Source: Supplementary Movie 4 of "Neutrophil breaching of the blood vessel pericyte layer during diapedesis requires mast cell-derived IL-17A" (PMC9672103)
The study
The authors use confocal intravital microscopy of the cremaster muscle in living, anaesthetised mice to follow neutrophils through the walls of inflamed venules, relative to endothelial cells, pericytes and perivascular mast cells.

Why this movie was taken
It films transpericyte migration (crossing of the pericyte layer into the surrounding tissue) and interstitial motility. It shows one post-capillary venule of a LysM-EGFP-ki; α-SMA-RFPcherry-Tg mouse with mast cells present, from 2 h after local TNF (300 ng). Green: neutrophils (bright GFP; tissue macrophages can be dimly green). Magenta: pericytes and smooth muscle cells (RFP). Dark blue: endothelial junctions (anti-CD31). Light blue: mast cells (anti-CD117). Single 3D view after a title card. Coloured lines are neutrophil tracks coded by time (blue early, red late); white arrows mark track direction. Scale bar 20 µm. The label under the time bar reads 1:48:00 at the end, apparently h:min:s; frame interval not given.

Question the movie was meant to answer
Where do neutrophils leave the vessel wall, and how do they move outside it, relative to mast cell positions?

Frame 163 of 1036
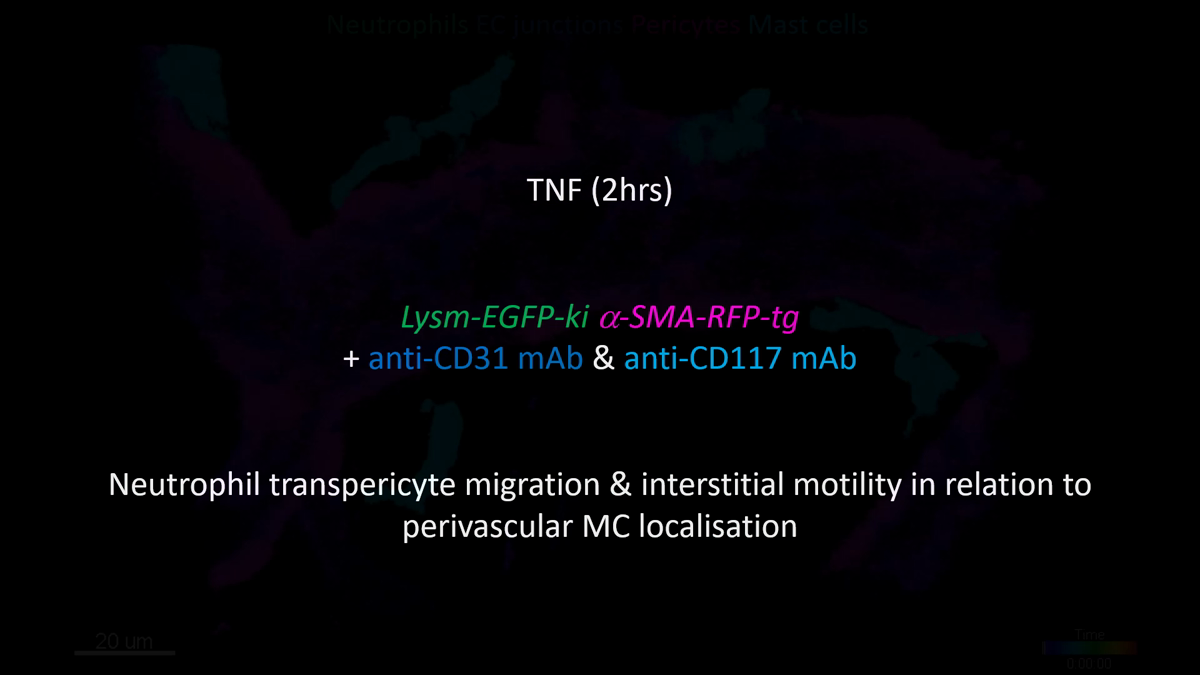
The system is a TNF-inflamed post-capillary venule in mouse cremaster muscle, the vessel type where neutrophils usually leave the blood. From other work, TNF makes the endothelium display selectins, ICAM-1 and chemokines, so neutrophils roll, arrest and squeeze through, mostly at the CD31-marked junctions. They then crawl in the narrow space beneath the endothelium until they find a gap between the α-SMA-positive pericytes and a permissive stretch of basement membrane, and only then enter the tissue. Mast cells, marked by CD117, sit close to the venule wall and can store or release TNF and chemokines, so they could mark preferred exit points and afterwards guide or hold neutrophils in the interstitium. The experiment tests this by tracking LysM-EGFP neutrophils against mast cell position.

Two hours after TNF, the wall should already be activated, though this fading title card shows anatomy rather than activity. The pericyte sheath can be made out along a wide venule with side branches, and several irregular mast cells lie against or just outside it; one, below the vessel, stretches along the wall and sends a process into the tissue. No neutrophil can be made out at this brightness, so neither their number nor any exit can be judged yet.

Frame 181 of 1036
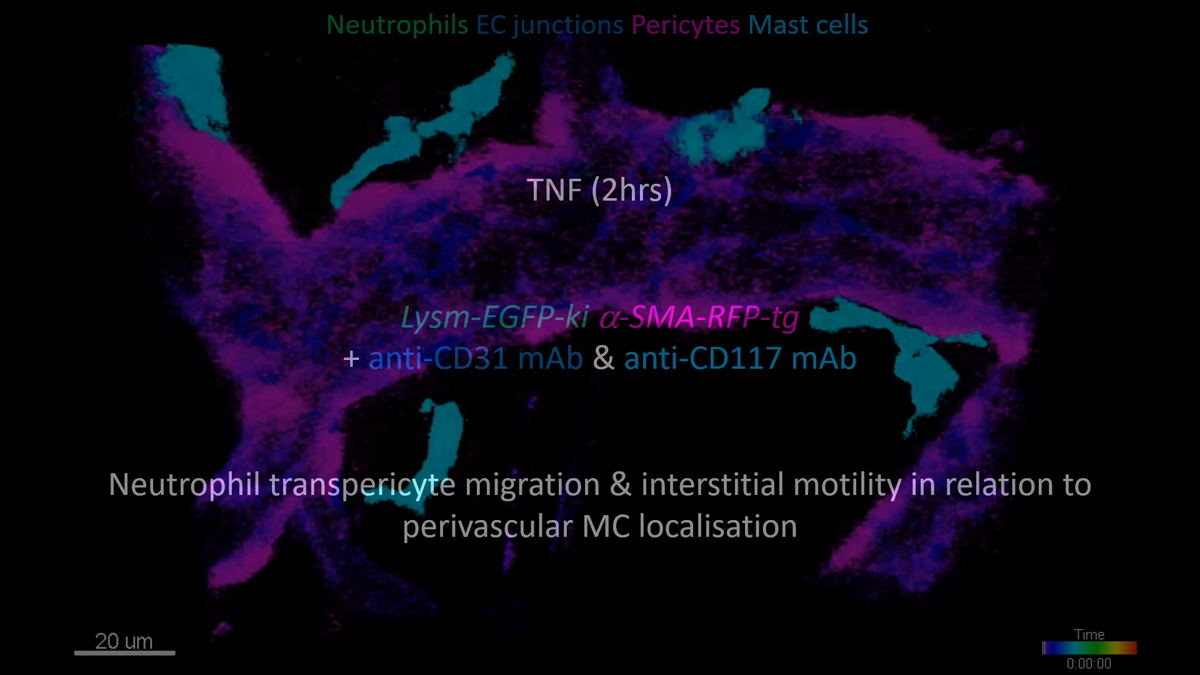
The venule has not changed: the clock still reads 0:00:00, and the rising signal is the opening fade, not reporter induction. What emerges is the terrain neutrophils must cross. The venule is roughly 35–40 µm wide, with an α-SMA-positive pericyte sheath continuing onto its branches. CD31 signal shows through this sheath in patches, which may mark thinner pericyte cover and so possible exit gaps, although the stronger pericyte signal at the vessel margins partly reflects looking along the curved wall.

About five CD117-positive mast cells or small clusters are spaced unevenly. Some lie against the wall, including one touching it near a branch point and extending into the tissue, while another sits in the interstitium beneath the vessel. Any mast cell cue would therefore probably be local, leaving stretches of wall for comparison.

No LysM-EGFP neutrophil is discernible. At 2 h of TNF that more likely means neutrophils are not yet displayed than that they are absent.

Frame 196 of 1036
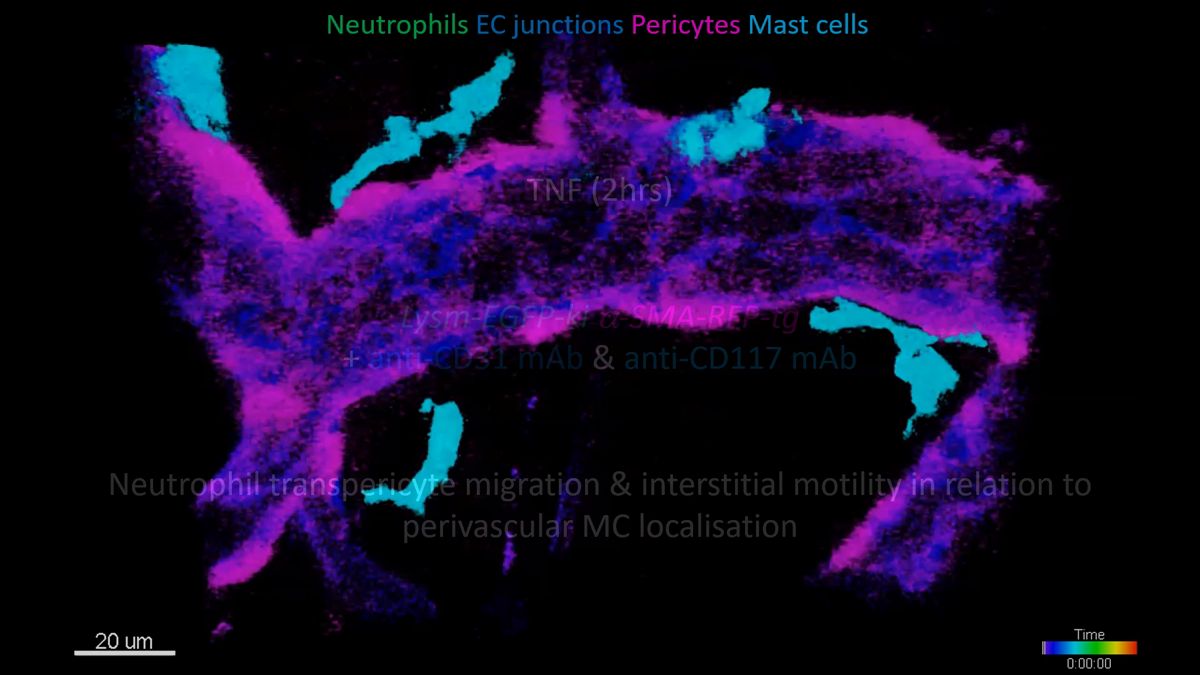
The venule and its mast cells have not moved on: the clock still reads 0:00:00, so the brightening is still the opening fade and tells us nothing about TNF's action over time.

At near-full brightness, the CD31 signal is patchy rather than a clear network of endothelial cell borders. Some dark patches on the wall lack both CD31 and α-SMA signal. Venular endothelium is normally continuous, so these are more likely weak signal than open holes, and my earlier idea that CD31-rich patches mark pericyte gaps should stay tentative. The neutrophils' own crossing points will be better evidence.

The CD117-positive cells appear as evenly filled shapes, which locate the mast cells but cannot show whether they have released granules. There is still no visible LysM-EGFP neutrophil, which now makes it more likely that the neutrophils are not yet displayed than that the fade is hiding them.

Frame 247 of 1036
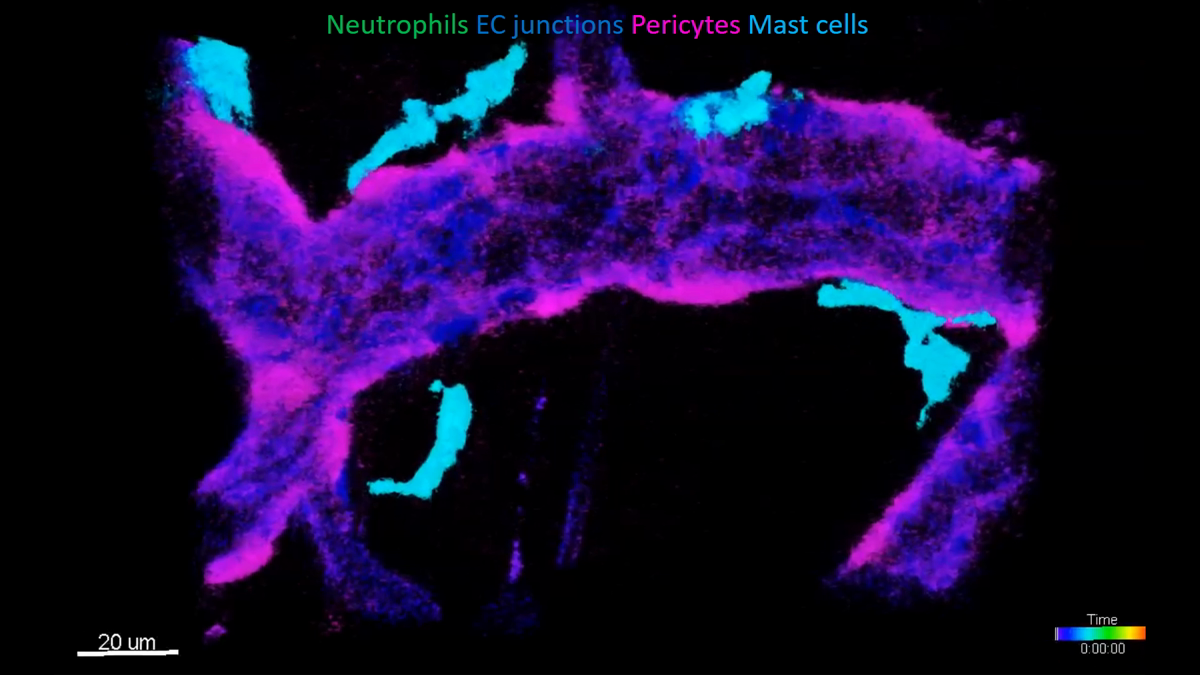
The venule and its mast cells did not visibly change: the clock still reads 0:00:00, and the small shift of the whole scene is the 3D view starting to tilt, not vessel movement or mast cell migration.

The new angle does help test how closely the mast cells sit to the wall. The cell below the vessel keeps its long arm along the α-SMA-positive sheath near the branch, with a thin line of pericyte signal now visible beside it, and the elongated cell above still meets the wall at one end. Both therefore probably lie within very short range of the pericytes, where released mediators could act locally, although a larger rotation is needed to confirm contact.

With the fade over, no LysM-EGFP signal is visible, not even the dim signal expected from tissue macrophages. That further favours the neutrophil channel being withheld, so exit sites still cannot be judged.

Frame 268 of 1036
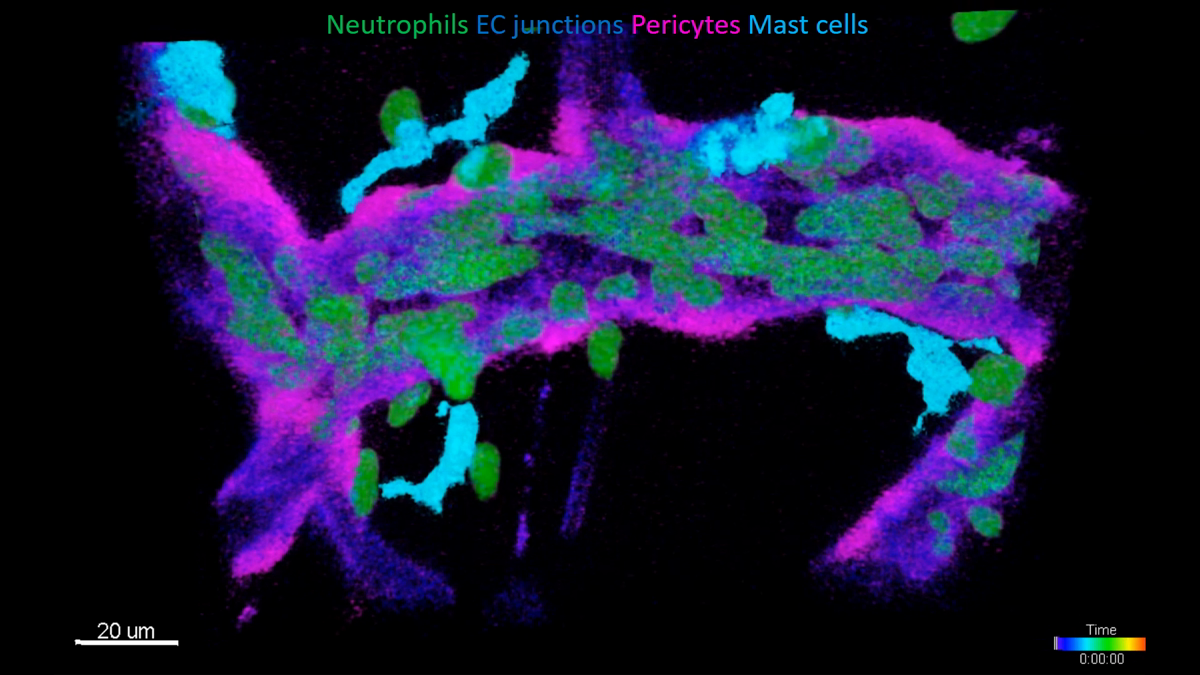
By 2 h of TNF this venule is already heavily loaded with neutrophils, and some have left it. The LysM-EGFP cells appear all at once with the clock still at 0:00:00, so their channel has been switched on, confirming it was withheld; this is a starting state, not a burst of recruitment. Neutrophils crowd most of the main vessel, and the large merged shapes are probably several touching cells. Their signal is veiled by CD31 and α-SMA signal, so most are probably in the lumen or within the wall, which this projection cannot separate.

Several of the neutrophils outside lie beside mast cells: two flank the interstitial one below the vessel, and another neutrophil bulges from the wall toward its tip, perhaps crossing the pericyte layer. Others sit by the elongated mast cell and the one near the branch. However, one at the lower wall and one far out in the tissue have no mast cell beside them. Proximity alone does not show attraction; the tracks must test that.

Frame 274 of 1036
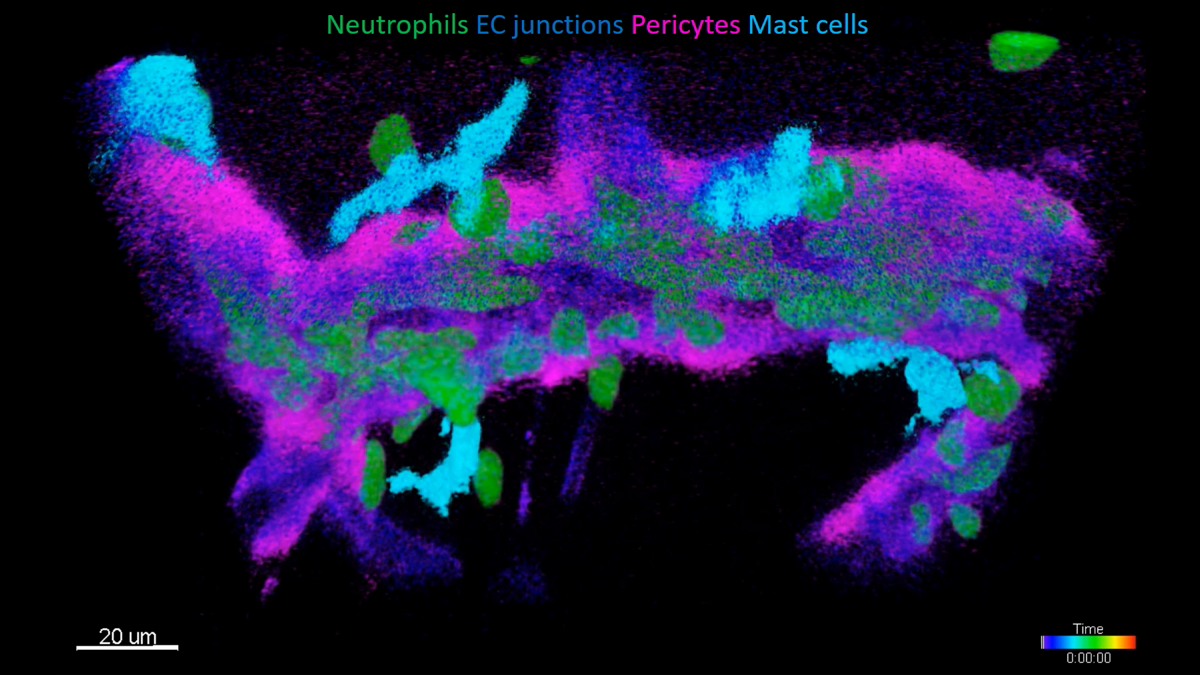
The neutrophils have not moved or left the vessel: the clock still reads 0:00:00, and only the viewing angle and rendering have changed. The many cells that seem to fade from the upper half of the venule are now seen through more α-SMA and CD31 signal. That fits with most of them being in the lumen or inside the wall, while the cells outside stay sharply outlined.

The tilt also tests the mast cell pairings. Below the vessel, the bulging neutrophil still meets the tip of the interstitial mast cell, and two others still flank it; the neutrophil by the branch also keeps its mast cell neighbour. Above, part of the elongated mast cell now overlaps a neutrophil at the wall, suggesting a second approach to the venule, although confocal blur in depth can stretch cells and exaggerate contact. These neighbours are therefore probably close in three dimensions, but whether mast cells guide or hold neutrophils remains untested.

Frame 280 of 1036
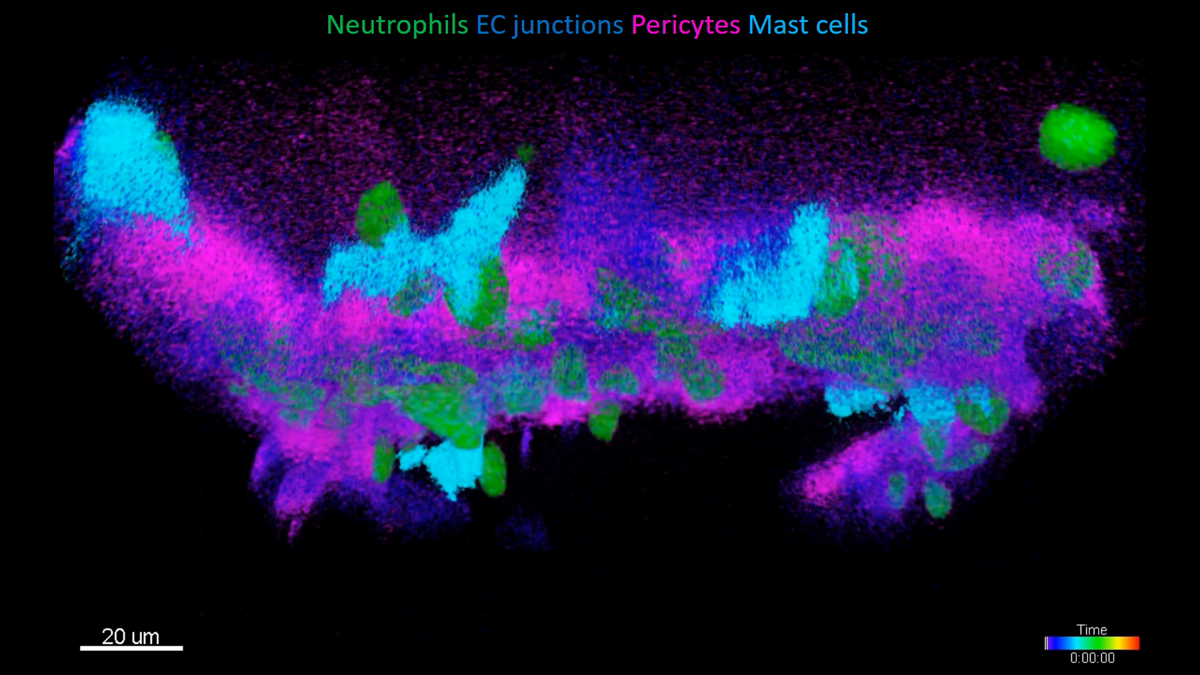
The neutrophils, mast cells and vessel wall are still at their starting state: the clock remains at 0:00:00, and the apparent shifts come from the continuing tilt of the view.

Several pairings survive this steeper angle. The bulging neutrophil still meets the mast cell below the venule, two neutrophils still flank that mast cell, and the elongated mast cell above still overlaps a neutrophil at the wall. Further along the upper wall, another neutrophil stays beside a broad mast cell, with CD117 signal now crossing part of it. Staying together from different angles makes true closeness more likely, though not proof of membrane contact or signalling.

Inside the venule, the neutrophils now project into a narrower band with many outlines lost, so counting them or separating luminal from sub-endothelial cells is unsafe. The isolated tissue neutrophil changes from flat to nearly round with viewing angle, so its outline says nothing yet about crawling or polarity.

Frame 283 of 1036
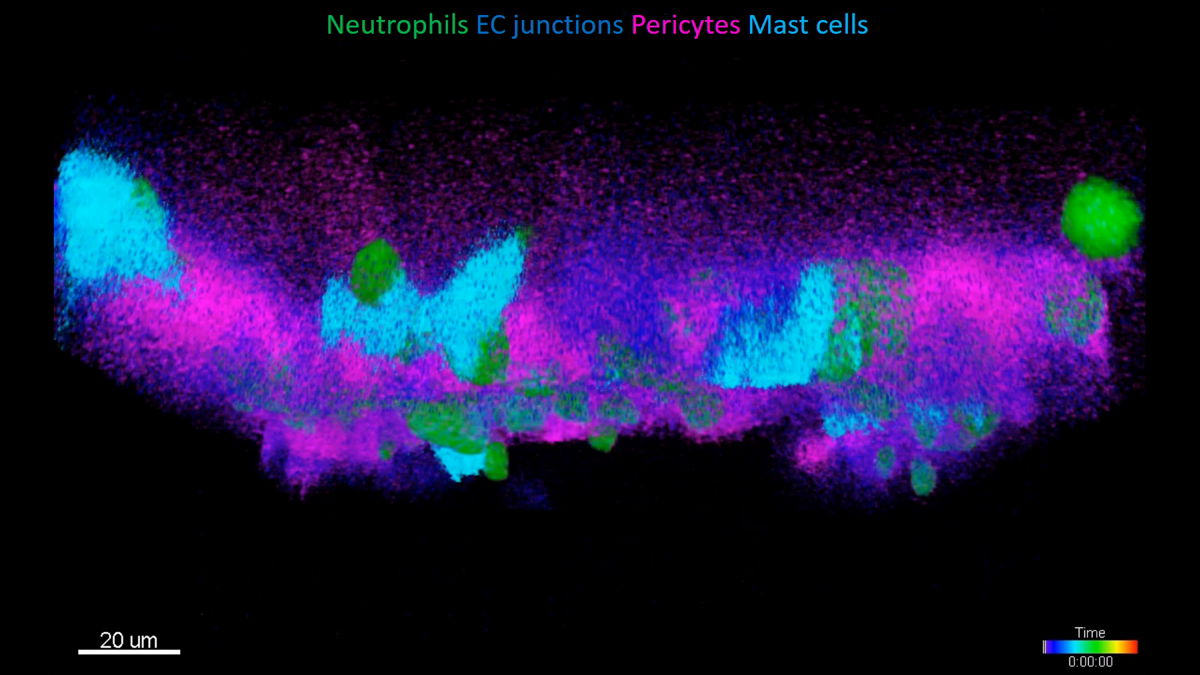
The neutrophils, mast cells and wall are still in their 2 h TNF starting state: the clock reads 0:00:00, so the apparent shifts come from the view tilting toward edge-on.

This angle helps separate tissue from wall. One neutrophil on the elongated mast cell above the venule now stands clear of the dense α-SMA signal, so it is probably already outside the pericyte layer, while a second lies where that mast cell meets the wall. If both are true neighbours, this mast cell could influence exit as well as later movement, but only tracks can show that. Below the venule, the bulging neutrophil and one flanking cell still adjoin their mast cell, but the other flanking neutrophil is now almost hidden behind α-SMA and CD31 signal, so its pairing is less secure than I suggested. The isolated neutrophil still has no mast cell beside it, so being in the tissue does not require current contact with one.

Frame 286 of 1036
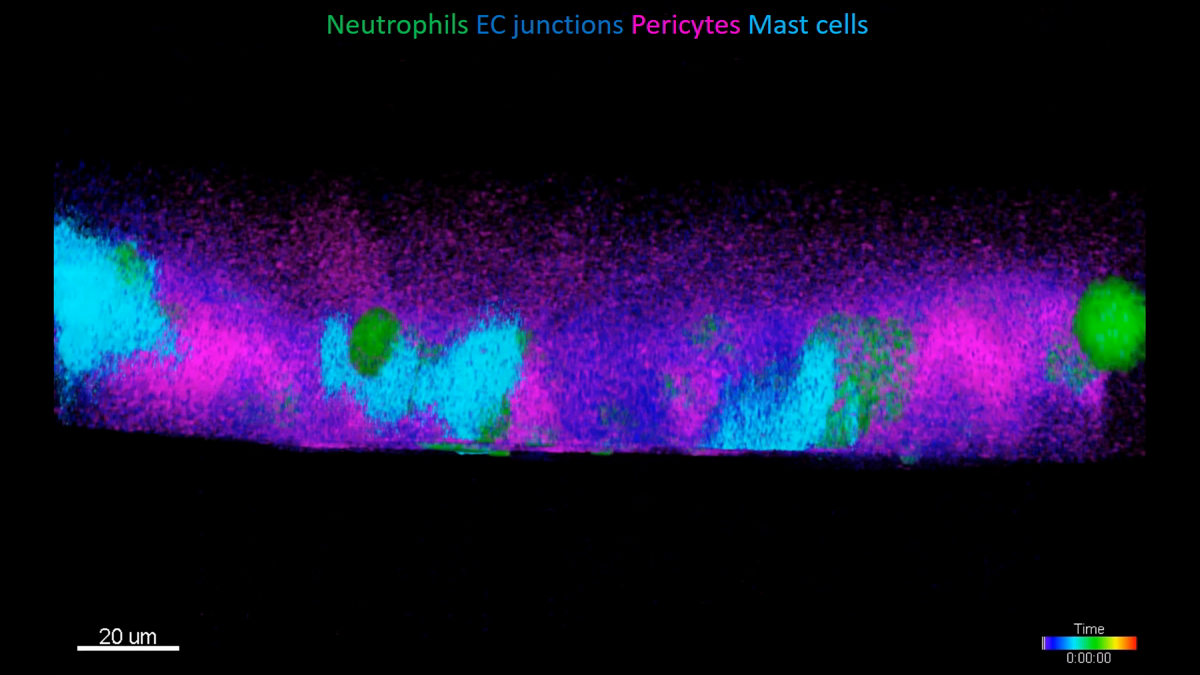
The neutrophils, mast cells and wall are still in their 2 h TNF starting state: the clock reads 0:00:00, and the view has only tilted to almost edge-on.

From the side, the mast cells span much of the same depth as the α-SMA-positive wall, so they probably lie alongside the venule rather than far above or below it. One neutrophil still overlaps a mast cell, with CD117 signal on both sides of it, which supports a close pairing. The isolated tissue neutrophil also falls within the venule's depth range, with no mast cell beside it.

Many neutrophils and part of the wall collapse into a thin line at a flat lower boundary. This suggests that the imaged volume cuts through the venule, so the neutrophil load I described may cover only part of its circumference, and exits on the unseen side could be missed.

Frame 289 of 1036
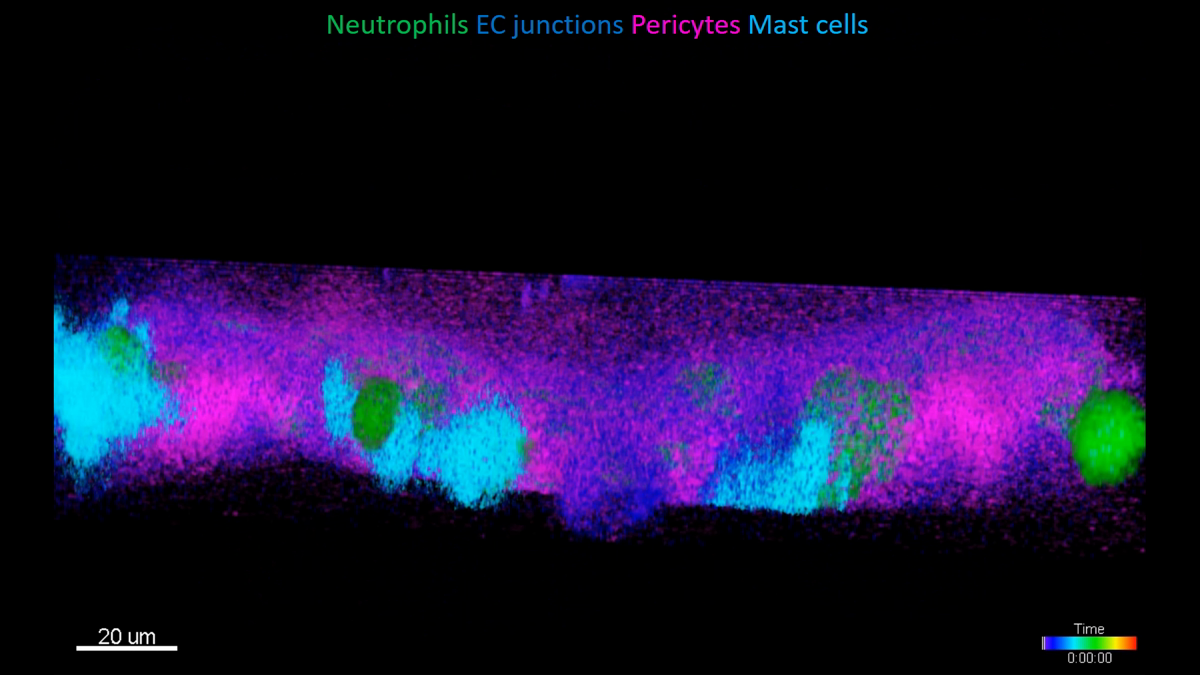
The neutrophils, mast cells and wall are still in their 2 h TNF starting state: the clock reads 0:00:00, and the view has tilted just past edge-on.

The thin line of neutrophils along the lower boundary has disappeared, as expected if they lay on a cut face of the imaged volume that has now turned away. This supports the idea that only part of the venule's circumference was captured. From this side, most remaining LysM-EGFP signal within the wall is dim and broken up behind α-SMA and CD31, which fits cells in the lumen or still beneath the pericytes. The neutrophil flanked by CD117 signal and the isolated tissue neutrophil stay sharply outlined, so both are probably outside the sheath.

A CD31-rich, α-SMA-poor stretch now projects beyond the wall's edge between two mast cells. It is probably a side branch seen nearly end-on, rather than a pericyte gap opening for neutrophil exit.

